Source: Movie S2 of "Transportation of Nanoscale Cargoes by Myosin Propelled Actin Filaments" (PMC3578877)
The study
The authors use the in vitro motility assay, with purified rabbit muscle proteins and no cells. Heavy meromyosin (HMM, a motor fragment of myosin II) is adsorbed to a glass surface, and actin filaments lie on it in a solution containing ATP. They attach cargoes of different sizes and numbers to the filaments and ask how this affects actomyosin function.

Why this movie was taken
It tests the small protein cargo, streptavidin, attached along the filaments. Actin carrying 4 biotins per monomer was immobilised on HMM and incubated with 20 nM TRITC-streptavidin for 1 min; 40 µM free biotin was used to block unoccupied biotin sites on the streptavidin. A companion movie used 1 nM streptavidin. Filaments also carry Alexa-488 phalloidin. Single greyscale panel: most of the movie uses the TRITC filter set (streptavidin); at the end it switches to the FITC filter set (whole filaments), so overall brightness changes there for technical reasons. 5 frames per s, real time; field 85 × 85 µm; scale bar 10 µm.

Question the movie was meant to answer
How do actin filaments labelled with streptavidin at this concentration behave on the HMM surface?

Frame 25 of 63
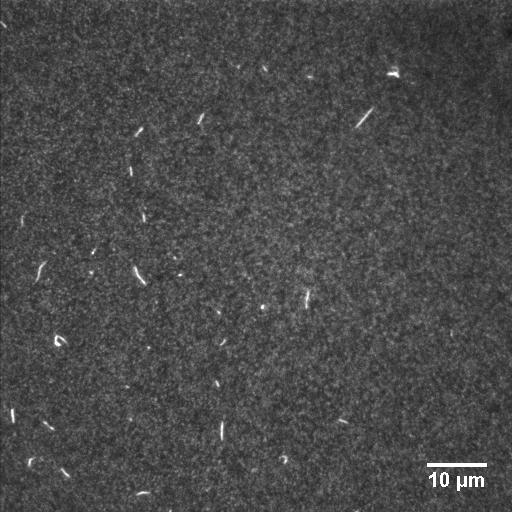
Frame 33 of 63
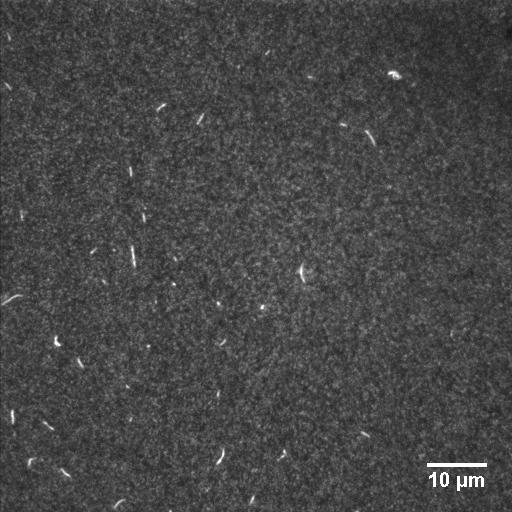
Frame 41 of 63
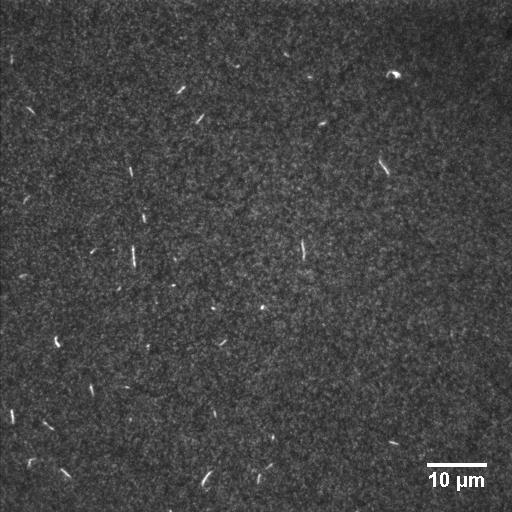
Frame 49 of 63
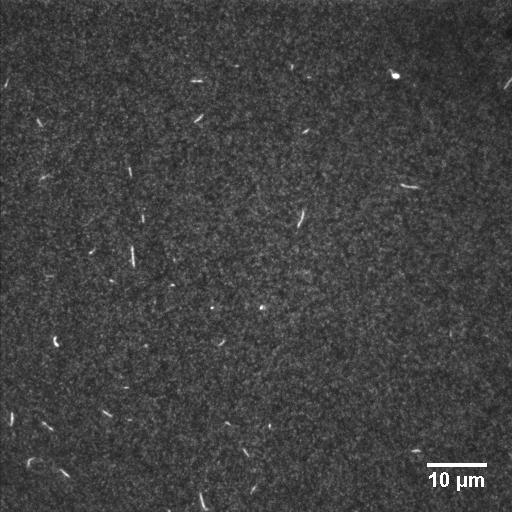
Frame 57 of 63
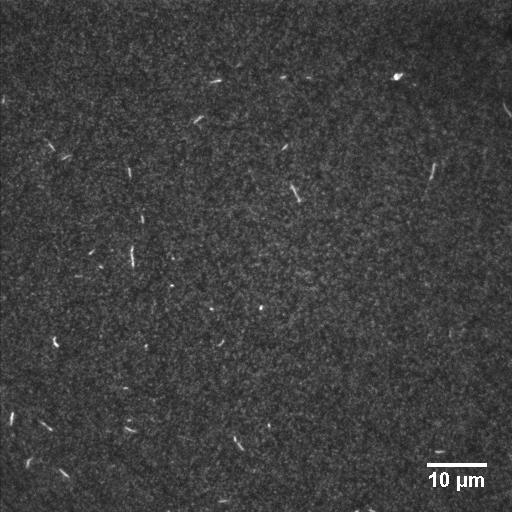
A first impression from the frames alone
Held filaments may thread through their pinning point: one arm goes in and another comes out on the far side. Seen: the hooked filament's arm slides past its bend between about frames 22 and 25, emerges on the other side and leaves as a free rod, while a bright stub stays. The ring-derived filament's free arm shortens into a compact body by frame 49. From about frame 56 a new arm grows out on a different side, and it is over 2 µm long in the phalloidin signal by frame 63. Known: myosin drives each actin filament in only one direction along its axis, set by its polarity. Inference: this changes the earlier reading. Heads should not simply pull the same arm back out, so emergence on the other side fits a rear feeding in and a leading end escaping. The hold would then be a place the filament can slip or reel through, not a fixed bond to one subunit. A dead head or streptavidin tether that rebinds, or a folded loop resolving, could do this. A second filament or a broken piece hidden in the compact body is the main alternative.

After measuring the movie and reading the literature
Stuck actin filament coils, then pokes out elsewhere
One long actin filament in this movie winds itself into a bright knot and then sticks a new arm out of the other side, which looks more like a coil turning and coming undone than a filament reeling through a fixed pin, while a second example is a filament sliding off a separate, brighter object that stays behind.

First, what could not be tested: no fiducial marks and no polarity label, so no measurement here can say whether the same piece of actin stays at the hold. Everything about threading is inference, and it rests on one object.

Actin driven by HMM often gets caught. On the left, a hooked object loses its free arm: at frame 23 its rear tip moves 4 px in one frame, and by frame 27 a rod of about 2.3 µm is free and gliding at about 3 µm/s. What remains keeps its place to frame 63 and, in the unsaturated phalloidin channel, is about twice as bright per length as the rod. Part of the rod had been lying over it. A filament held across a cross-linked pair or fold, then released, explains this without threading; a folded filament that snapped remains possible.

The ring at upper right is more interesting. Its tail sweeps clockwise and winds into a body about 1 µm wide. From frame 49 to 59 the left arm shortens from 8.9 to 4.5 px while a right arm lengthens from 5.1 to 8.8 px, with correlation -0.96 and a nearly constant sum; the right arm is 13.1 px at frame 63. This agrees with the reader's "rear in, front out". It is equally expected from a coil undoing itself, and both arms swing in the same sense, as a turning coil would. About 20 px of filament is still crumpled in the core. Brightness falls to 0.70, within the controls' 0.52-0.79, so a second filament is not needed, but scatter and saturation leave room for a small severed piece.

Of five companion movies opened, two show a held filament turning or refolding so that its arm reappears elsewhere; none shows passage across the hold, and in S1 the held end stays put. Reappearance on another side alone is therefore no proof of passage.

The paper reports streptavidin cross-links, spools, no rescue by biotin at high loading, and rotation about an attached quantum dot. Fig. 1B shows the bright body without comment; Fig. S1 only sketches attachment. Pinned filaments that spiral, swirl and beat are established, as is motor-driven severing. What is left as new is one coil that partly undoes, exchanging one arm for another.

Verdict: observation confirmed in 2 of 2 objects; interpretation allowed but unproven in 1, not needed in the other; a new case of a known kind, of modest interest.

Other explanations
(a) Reeling through a surface hold (dead head or rebinding tether). For: anticorrelated arms with near-constant sum in 1 object, slow extension. Against: about 20 px of filament is crumpled in the body rather than crossing a point; both arms swing together. A rigid elongated body shifting against its bright core would also keep the sum constant, so this measure does not separate the readings. About 0.2 for the ring, under 0.1 for the hook. (b) Second filament or severed piece hidden in the ring body. For: the long filament near (110,365) shortens from 28.5 to about 21 px after f27 with a piece left behind; a dim spot parts from the ring at about f10 as its skeleton drops from 38 to 27 px. Against: total intensity fits one filament and shows no jump. Intensity scatter (about 5-10%), saturation and control spread (0.52-0.79) mean a piece of up to perhaps a fifth cannot be excluded. About 0.15. (c) Hook: one folded filament snapped at the bend, its folded front being the stub. About 0.2; the brightness of the stub fits this too. (d) Stage shift, saturation or filter switch: real but too small; the arm is 13 px and seen in both channels. Under 0.05.

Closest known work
Nearest: PMC3578877 (opened, source): same spools, cross-linked filaments and rotation about an attached particle; new here is only the partial uncoiling with one arm exchanged for another (1 object). PMC12056559 (opened): simulated actin pinned at one end on motors; states that defects or inactive motors can pin filaments and that spiralling, swirling and beating are known. Same: turning, tightening held filament. Differs: fixed pin, no slip or escape in the passages read. PMC7948409 (opened): HMM-driven buckling and severing; supports the breakage rival. PMC5524339 (opened): intermittent sliding with strongly bound mutant myosin; no arm geometry in the passages read. PMC6494787 (not opened, abstract only): dead heads compromise motility. Early spiral and beating experiments are known to me only through PMC12056559's citations.

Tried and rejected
Hidden second filament tested by summed intensity with bleaching controls and FITC mass per length: not needed, but a small piece is not excluded. Stage shift and saturation (up to about 12 saturated pixels in the ring body) are real but do not make the arms. A tail path longer than the contour was considered as proof of threading and dropped, since turning about a fixed front gives the same. Arm thresholds varied: the exchange survives. Failed or weak: a check script error; a check output was cut before its masses printed; one control in a check was invaded by another filament after f26 and ignored; rod mass in a check scatters (about 3,500-8,800), so hook mass balance was not used. Searches found no report of reeling through a pin in a limited index.

